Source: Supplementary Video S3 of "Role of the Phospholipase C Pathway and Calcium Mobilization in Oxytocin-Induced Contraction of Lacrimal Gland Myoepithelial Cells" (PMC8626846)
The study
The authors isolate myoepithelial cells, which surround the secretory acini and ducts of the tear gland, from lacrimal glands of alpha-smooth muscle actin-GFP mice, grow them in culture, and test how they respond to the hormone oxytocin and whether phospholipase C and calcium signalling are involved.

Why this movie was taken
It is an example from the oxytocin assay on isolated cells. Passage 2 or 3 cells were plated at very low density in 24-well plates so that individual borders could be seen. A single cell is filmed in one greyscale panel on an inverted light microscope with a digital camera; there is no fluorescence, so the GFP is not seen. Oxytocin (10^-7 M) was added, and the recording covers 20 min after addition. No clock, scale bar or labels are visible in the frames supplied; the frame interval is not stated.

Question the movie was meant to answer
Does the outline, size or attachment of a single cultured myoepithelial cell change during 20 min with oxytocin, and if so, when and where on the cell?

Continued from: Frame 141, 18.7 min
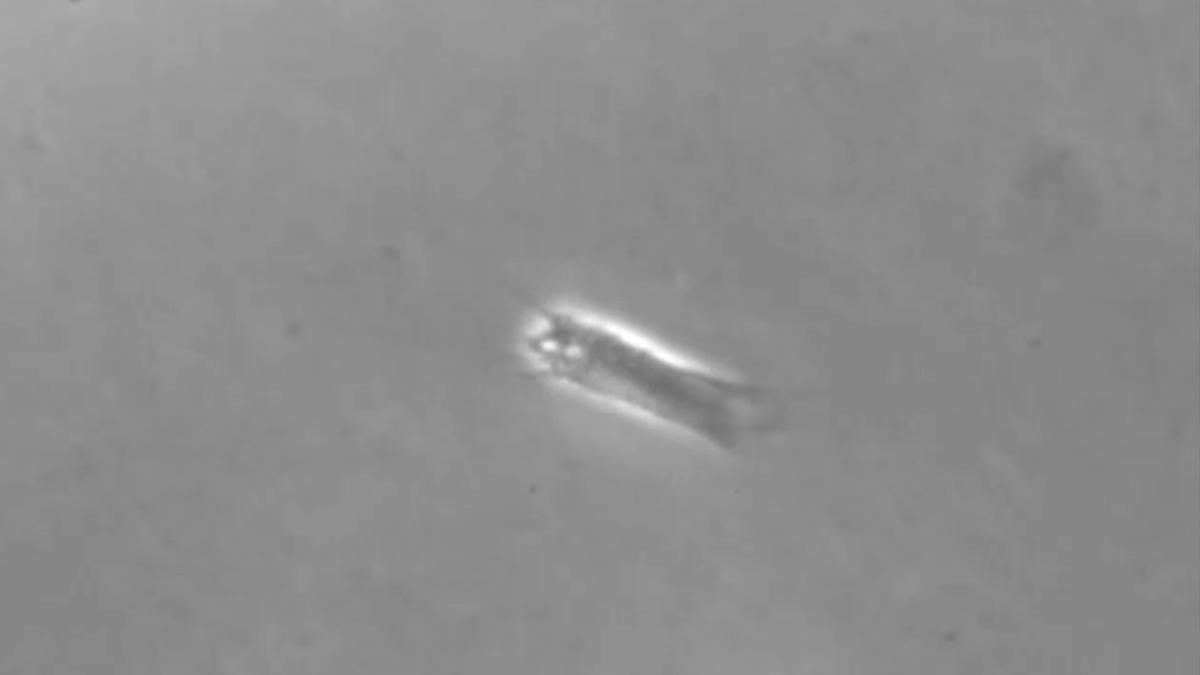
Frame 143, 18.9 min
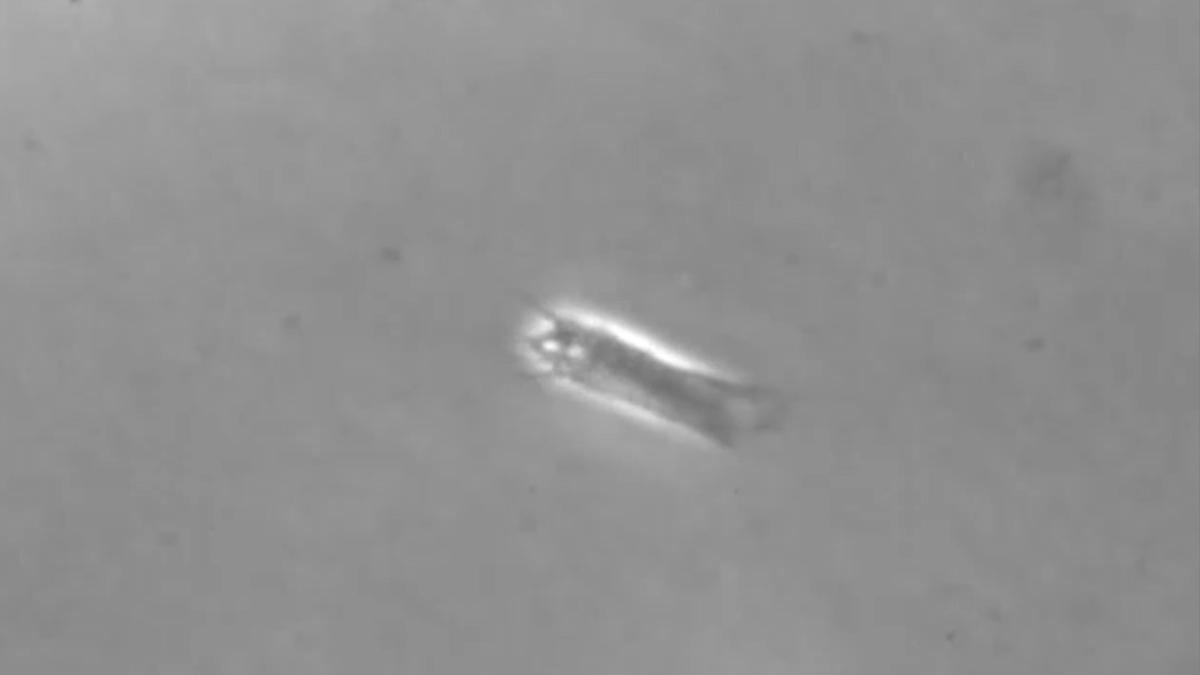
The myoepithelial cell barely shortens over these roughly 15 seconds. Its blunt narrow end and vesicle-like inclusions shift inward by no more than about half a percent of its length, and both flanks stay in place. This is near the limit of what can be measured, but it is in the same direction as before, so slow contraction could still be under way.

At the broad end, the lamella's rim is darker and more continuous, curving around to join the corner on the more strongly haloed flank, but it does not advance. Specks on the dish sharpen at the same moment, so this is probably contrast rather than spreading. The thread I described from that corner is now hardly distinguishable, even though other detail is clearer, which weakens my retraction-fibre reading there. A fine line does still run outward from the narrow end beside the same flank, probably a tether left where the peaked corner withdrew. The cell remains shortened and held at its broad end.

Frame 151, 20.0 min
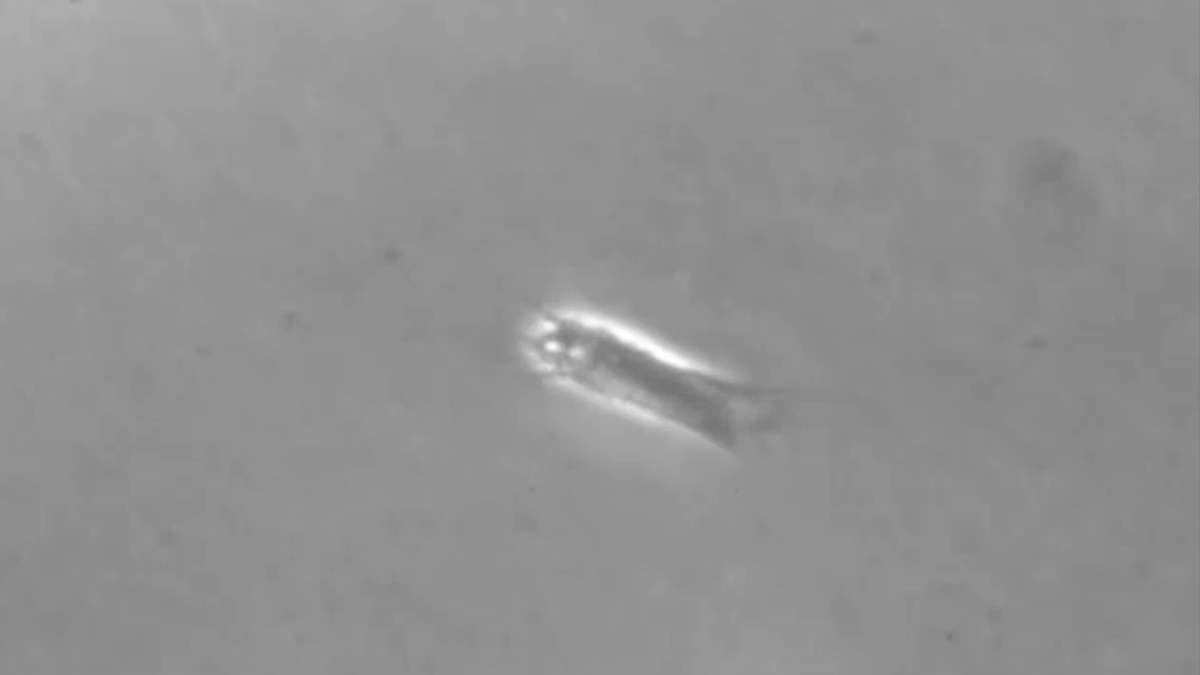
The myoepithelial cell ends the recording still contracted. In the first seconds of this last minute the blunt narrow end and the vesicle-like inclusions edge in by about another half percent of the cell's length; after that nothing measurable moves. This need not mean that tension is fading or newly balanced. For most of the minute the picture is a near-exact repeat and drifting debris hardly moves either, so the final rate of shortening cannot be judged.

At the broad end, the lamella's rim pales again while its lower corner ends in a cleaner point. Faint streaks again seem to run outward from the corner on the more strongly haloed flank, but they are no stronger than traces seen there earlier and cannot be told from image noise, so a tether or filopodium there remains unproven.

The cell has neither re-spread nor detached by 20 min. Its delayed, lasting shortening, mainly from the narrow end, fits oxytocin-driven actomyosin contraction, but this cell alone cannot establish the hormone, phospholipase C or calcium as the cause.

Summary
Lacrimal myoepithelial cells carry smooth-muscle-type actin and the oxytocin receptor (PMC6028591). In related cells, oxytocin acts through phospholipase C and calcium to make myosin pull on that actin; a spread cell shortens once the pull beats its adhesions. None of this signalling is visible here.

For about 7 min this cell kept nearly all its length, but its narrow end was already giving way. From about 3 min the taper slid back and thinned, losing about half its spread area by 6.5 min, while its tip crept in by only 3-4% of the cell's length. At about 7.3 min the tip released, at up to 10% per minute, and the taper collapsed into a refractile bulge, costing about 20% of the length by 10 min. The narrow end then moved in at a strikingly even 1-1.5% per minute from about 11 to nearly 19 min. From about 10 min this pull reached the body: the inclusions crowded together and were carried toward the broad end, the peaked corner drew in, and the side process shrank to a stub. The broad lamella also lost several percent, mostly after 12.5 min. By 20 min the cell was about 40% shorter, its narrow end a little over half as wide, and brighter-edged, so probably thicker. It had neither detached nor re-spread.

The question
Yes: outline, size and attachment all change. The movie answers when and where clearly, but why only partly. The taper is thinning by 5.2 min, the narrow end has released by 9.1 and 10.0 min, the body is being compressed by 12.5 min and drawn along at 15.9 min, and the 20.0 min frame shows a compact cell held by its broad end. Most shortening comes from the narrow end; the broad end's lower corner and lamella draw in less, while its upper corner hardly moves. Whether shortening was ending is unknown, because the last minute is almost a repeated picture. With one cell, no untreated control, at most a single frame before addition and no calcium or phospholipase C readout, the movie cannot establish that oxytocin caused this. In a companion recording of a denser field from the same assay, another spread cell rounds up after a delay while several neighbours barely change, so responses vary; that is not an untreated control. Spontaneous tail retraction remains possible.

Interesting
The response begins gently and then accelerates. Tension may rise on a shrinking contact until it fails, or the adhesion may be disassembled first. I am confident of the order, thinning before release, but not of the mechanism. Traction force microscopy with labelled paxillin would show whether force rises before adhesion is lost.

The ends behave unequally: the narrow end yields first while the broad end largely holds. The broad end may have stronger adhesions, or myosin activity may be higher at the narrow end. The asymmetry is clear here but could be particular to this cell. Many cells, imaged for adhesions and phosphorylated myosin light chain with and without oxytocin, would test it.

The lost taper becomes a refractile bulge that is later absorbed, and the steady pull that follows outlasts the release by more than ten minutes. Surplus membrane may be folded or internalised, perhaps helping the cell re-spread later, and the constant rate suggests sustained motor activity rather than recoil, which should decay. The absorption is fairly clear; its route is a guess. A membrane dye, a myosin inhibitor added after release, and filming after oxytocin washout would test this.

